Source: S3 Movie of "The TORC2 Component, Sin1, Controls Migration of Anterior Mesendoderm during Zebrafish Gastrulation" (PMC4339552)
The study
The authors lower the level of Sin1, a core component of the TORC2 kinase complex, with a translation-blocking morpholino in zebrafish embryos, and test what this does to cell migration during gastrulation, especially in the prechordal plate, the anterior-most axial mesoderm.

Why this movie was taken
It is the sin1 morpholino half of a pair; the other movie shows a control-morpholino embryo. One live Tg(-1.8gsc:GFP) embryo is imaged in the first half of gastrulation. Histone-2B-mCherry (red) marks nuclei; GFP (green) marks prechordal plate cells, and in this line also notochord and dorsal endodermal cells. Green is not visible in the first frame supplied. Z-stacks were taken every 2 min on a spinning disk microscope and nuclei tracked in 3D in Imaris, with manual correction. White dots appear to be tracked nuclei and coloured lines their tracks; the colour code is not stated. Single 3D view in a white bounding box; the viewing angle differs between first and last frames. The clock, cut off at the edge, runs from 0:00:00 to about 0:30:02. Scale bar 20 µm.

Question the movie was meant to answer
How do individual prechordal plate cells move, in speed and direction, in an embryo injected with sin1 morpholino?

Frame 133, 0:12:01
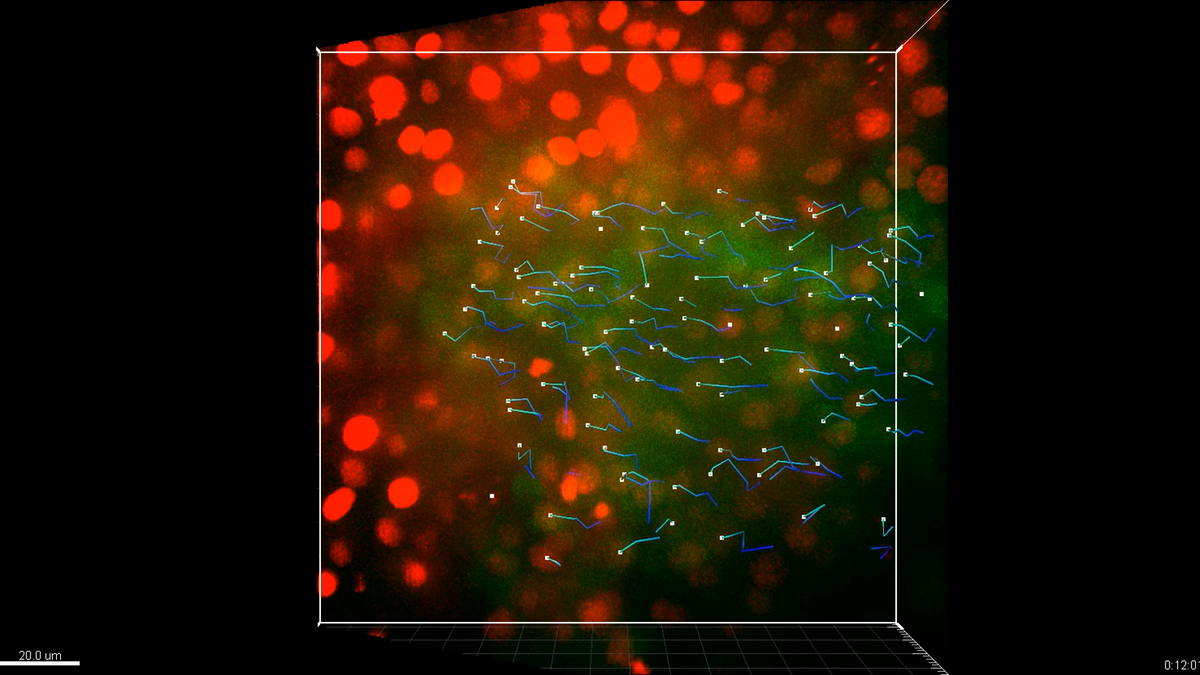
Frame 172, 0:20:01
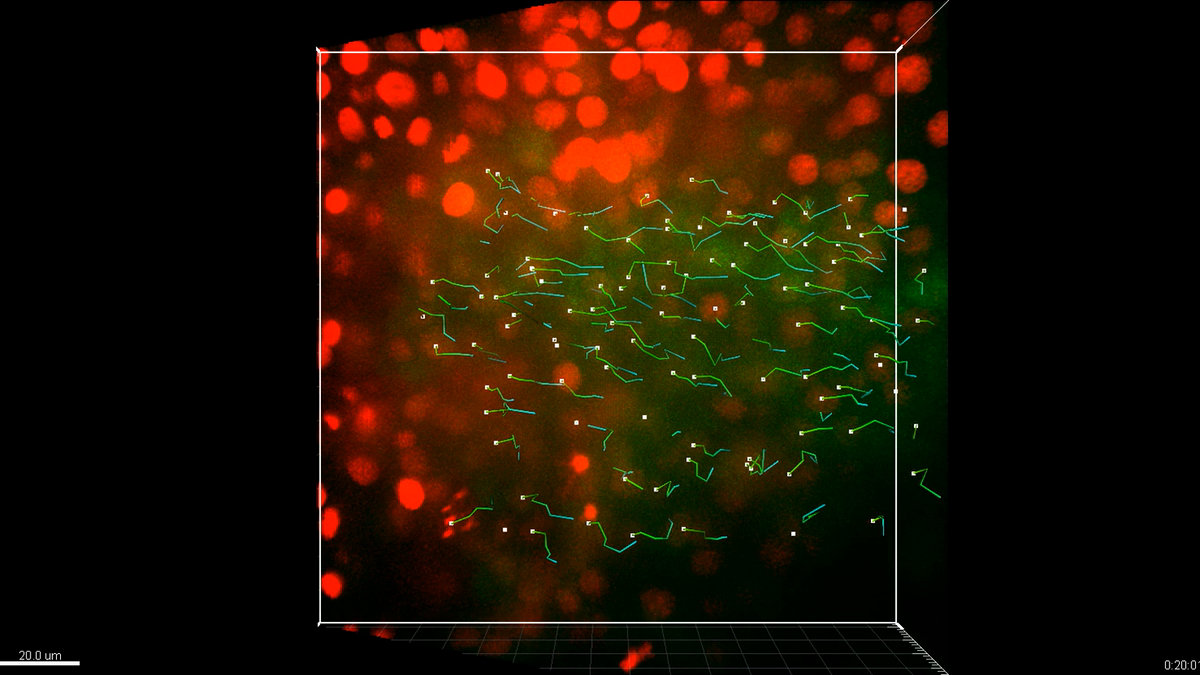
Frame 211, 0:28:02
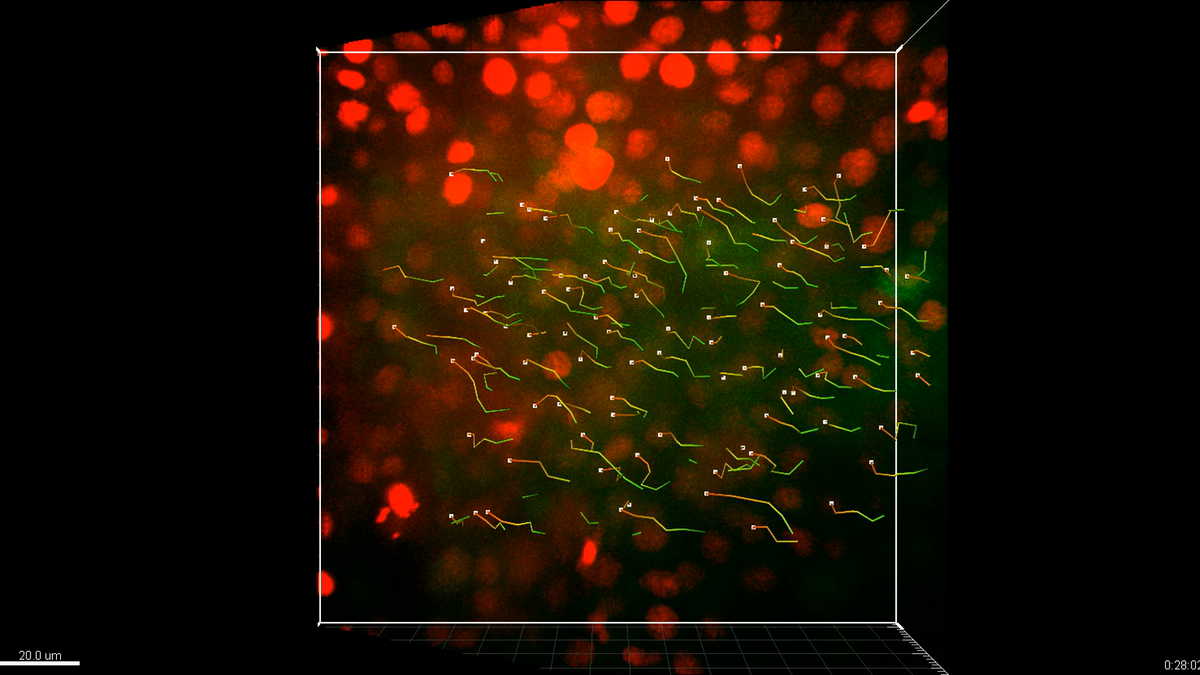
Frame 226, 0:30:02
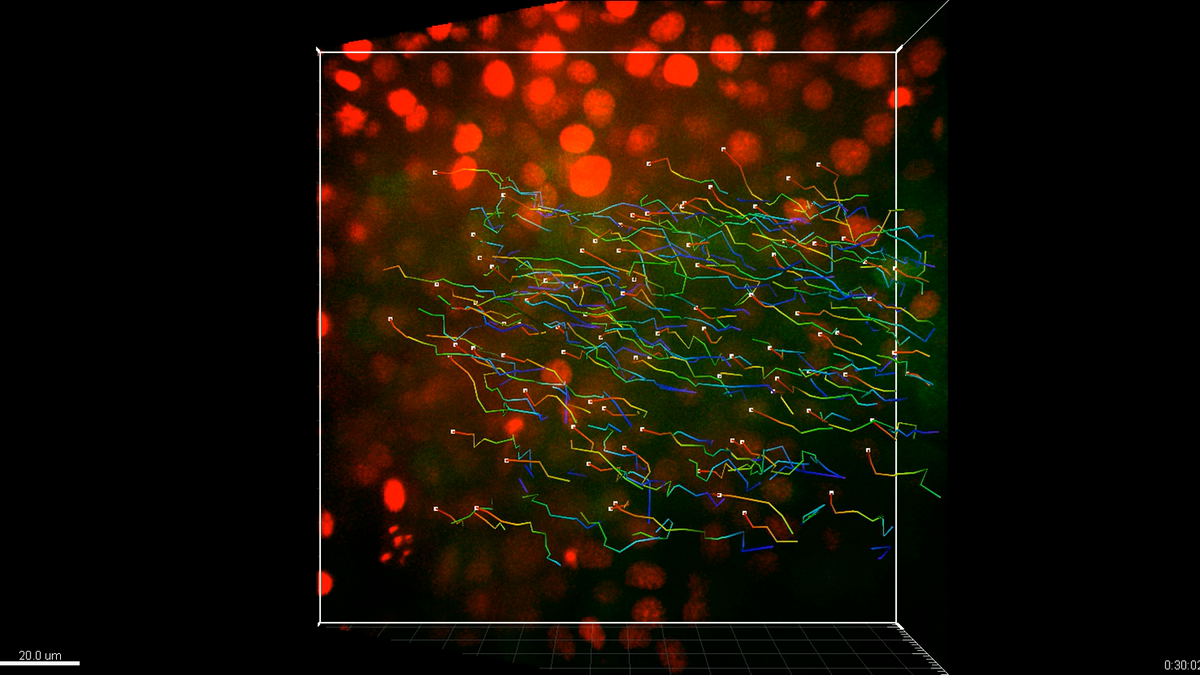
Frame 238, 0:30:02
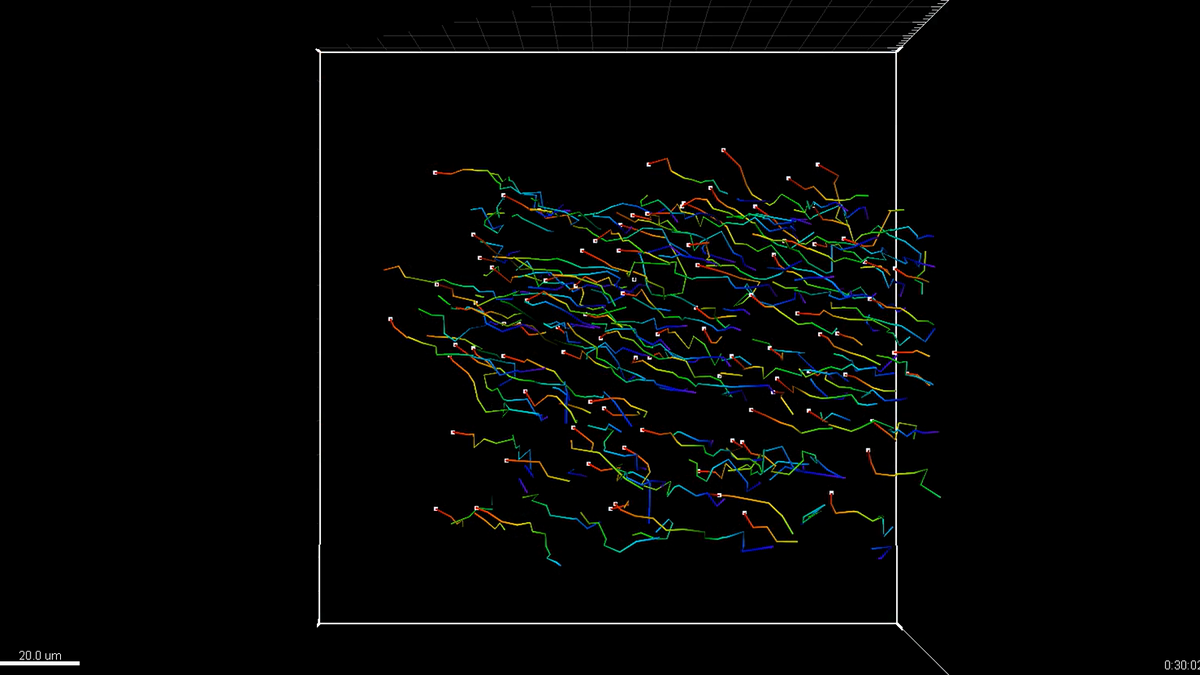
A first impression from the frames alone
Fragmented chromatin travels forward, then stops beside a nearly stationary nucleus. Seen: from about 0:14 the fragments move forward by roughly 20 µm in projection (by eye), reaching a bright nucleus by about 0:22. That nucleus has barely moved since about 0:12. The fragments then stay within about one nuclear diameter of it until 0:30, overlapping it at 0:28 and partly separating again at 0:30. Living neighbours keep advancing during the stall. A dying cell carried passively should keep drifting with the stream, so this move-then-dock sequence suggests capture or a local barrier. Established: zebrafish early-embryo surface epithelial cells can push and engulf apoptotic cells. Inference: the stationary cell, or an unlabelled neighbour, may be handling the corpse. My notes tested engulfment only by overlap and missed the arrest. The initial forward run, faster than the typical cell, also shows that forward displacement alone does not prove active migration.

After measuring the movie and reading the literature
Dying cell's fragments run forward, then slow
Broken-up DNA from one apparently dying cell in one Sin1-depleted fish embryo moved forward about 20 µm in 8 minutes into a corner where almost no nuclei advance, then shifted little overall, with no good evidence that a nearby nucleus captured it.

What would decide this finding cannot be tested here: after 20 min every image is one fixed view, so late depth is unknown, and there is no membrane label or death marker. The evidence is one cluster in one embryo at nine time points.

One cell in this sin1-morphant embryo carries chromatin broken into several bright pieces, the usual look of apoptosis. The first reader saw it run forward and dock at a nearly stationary nucleus. The run is real; docking is not established.

The fragments advance about 20 µm between 14 and 22 min. Three of the four steps are ordinary, about 1.5-2.2 µm/min beside a published morphant mean of 1.59. The fourth, about 11 µm, exceeds the 95th percentile of tracked-cell steps, though my linking cap limits that comparison. Fragment number, spread and brightness are continuous across it, so I treat it as one cell, with some doubt.

After 22 min net advance falls to about 4 µm in 8 min, but the fragments still shift 6-23 px per interval, and the supposedly fixed nucleus drifts forward by almost the same net amount. Their separation is larger than expected for random points at three of five times. They overlap once and part again.

The corner is slow in general: 10 of 11 linked nuclei there do not advance, against four of five dim nuclei behind it that do. Five of five bright nuclei behind it are slow too, so place and layer cannot be separated. That is enough to make a special capture unnecessary, but not to say why the fragments slowed.

Fitting a camera to the bounding box puts the fragments at 20 min at nearly the height the nucleus had at time zero, so the reader's own refutation, different layers, is not met. I first took the sloping upper edge, which the fragments approach from 17 to 9 µm while brightening fourfold, as the outer tissue. It is a display clipping plane that slices nuclei flat, and the cluster rises only about 2 µm, so that reading is withdrawn.

Zebrafish surface epithelium is known to push and engulf apoptotic cells. The step here is below the published threshold, though 2-min sampling could hide a faster push.

One side result: the authors' tracking follows this cell from 14 to 20 min, then continues the same track elsewhere. One track among about a hundred should barely change their averages.

The one control embryo shows no such cluster by eye, which cannot link death to Sin1. In the parts of the paper I read or searched, and in Fig 3, dying cells are not reported.

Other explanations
1. Pushing by an unlabelled epithelial cell's arms, then holding or partial uptake. ~0.2. For: known in zebrafish blastula/shield-stage embryos (PMC13522565); uneven run with 1 of 4 fast steps. Against: ~5.6 µm/min is below the 8.2 µm/min threshold used there (2-min sampling could hide a faster push); 12-23 px steps after 22 min and dispersed fragments argue against a closed phagosome; no membrane label, so untested.
2. Capture by the bright nucleus's own cell. ~0.1. For: similar 3D height (14.2 +- 0.5 µm at 20 min v 14.9 +- 1.4 µm at time 0), so the first reader's different-layer refutation is not met; overlap in 1 of 5 images; shared net drift. Against: farther than random at 3 of 5 times; parts again at 30 min; other nuclei there are equally slow; heights are 20 min apart.
3. Two different fragmented cells before and after 20-22 min. ~0.12. For: largest step. Against: continuous count, spread and brightness; no cluster left behind at 22 min.
4. Drift with the deep stream throughout. ~0.05. Fits 14-20 min roughly (1.5-2.2 µm/min v published mean 1.59), not the fast step or later slowing.
5. Artefact of held frames, saturation or perspective producing the whole event. ~0.03. Clipping remains a real limit: it may hide parts of the cluster or its true neighbours.

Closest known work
Nearest: PMC13522565 (opened in passages; Hakkinen et al., Nat Commun 2026). Zebrafish outer epithelial cells take up apoptotic cells by phagocytic cups and push them with epithelial arms, so corpses move without own motility, from blastula to shield stage. Same: moving, sometimes fragmented, apoptotic targets in early zebrafish. Differs: Bax-induced mosaic death, membrane/actin labels, no Sin1/TORC2 loss, no prechordal plate. LEFT AS NEW: only one unlabelled example of a moving, apoptosis-like cluster beside the prechordal stream of a sin1 morphant; no new mechanism. Its ref. 8, source of the pushing speed, is I believe Hoijman et al. 2021 (memory; not found or opened).
PMC6797755 (opened in passages): non-programmed apoptosis, variable in number and position, in 8-10 hpf zebrafish. Same: scattered dying cells at gastrula stage. Differs: Wnt-unfit cells; no corpse transport in the passages read.
PMC3958507 (not opened; abstract opening only): Pou5f1 promotes cell survival in zebrafish gastrulation.

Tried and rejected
Reaching the outer layer (my own first reading): withdrawn, because the rendered edge is a clipping plane slicing nuclei and the cluster's height barely changes. Bright = superficial = slow: not separable from place (corner dim nuclei 2 of 2 slow; bright nuclei behind 5 of 5 slow). Automatic fragment detector: fires everywhere and missed the visible cluster at some times, discarded. Lower-left diving track as the corpse's late path: rejected, its dots from 22 min do not lie on the fragments. Late 3D depth: not recoverable, the image volume disappears before the final rotation. Proximity as docking: rejected by random placement.

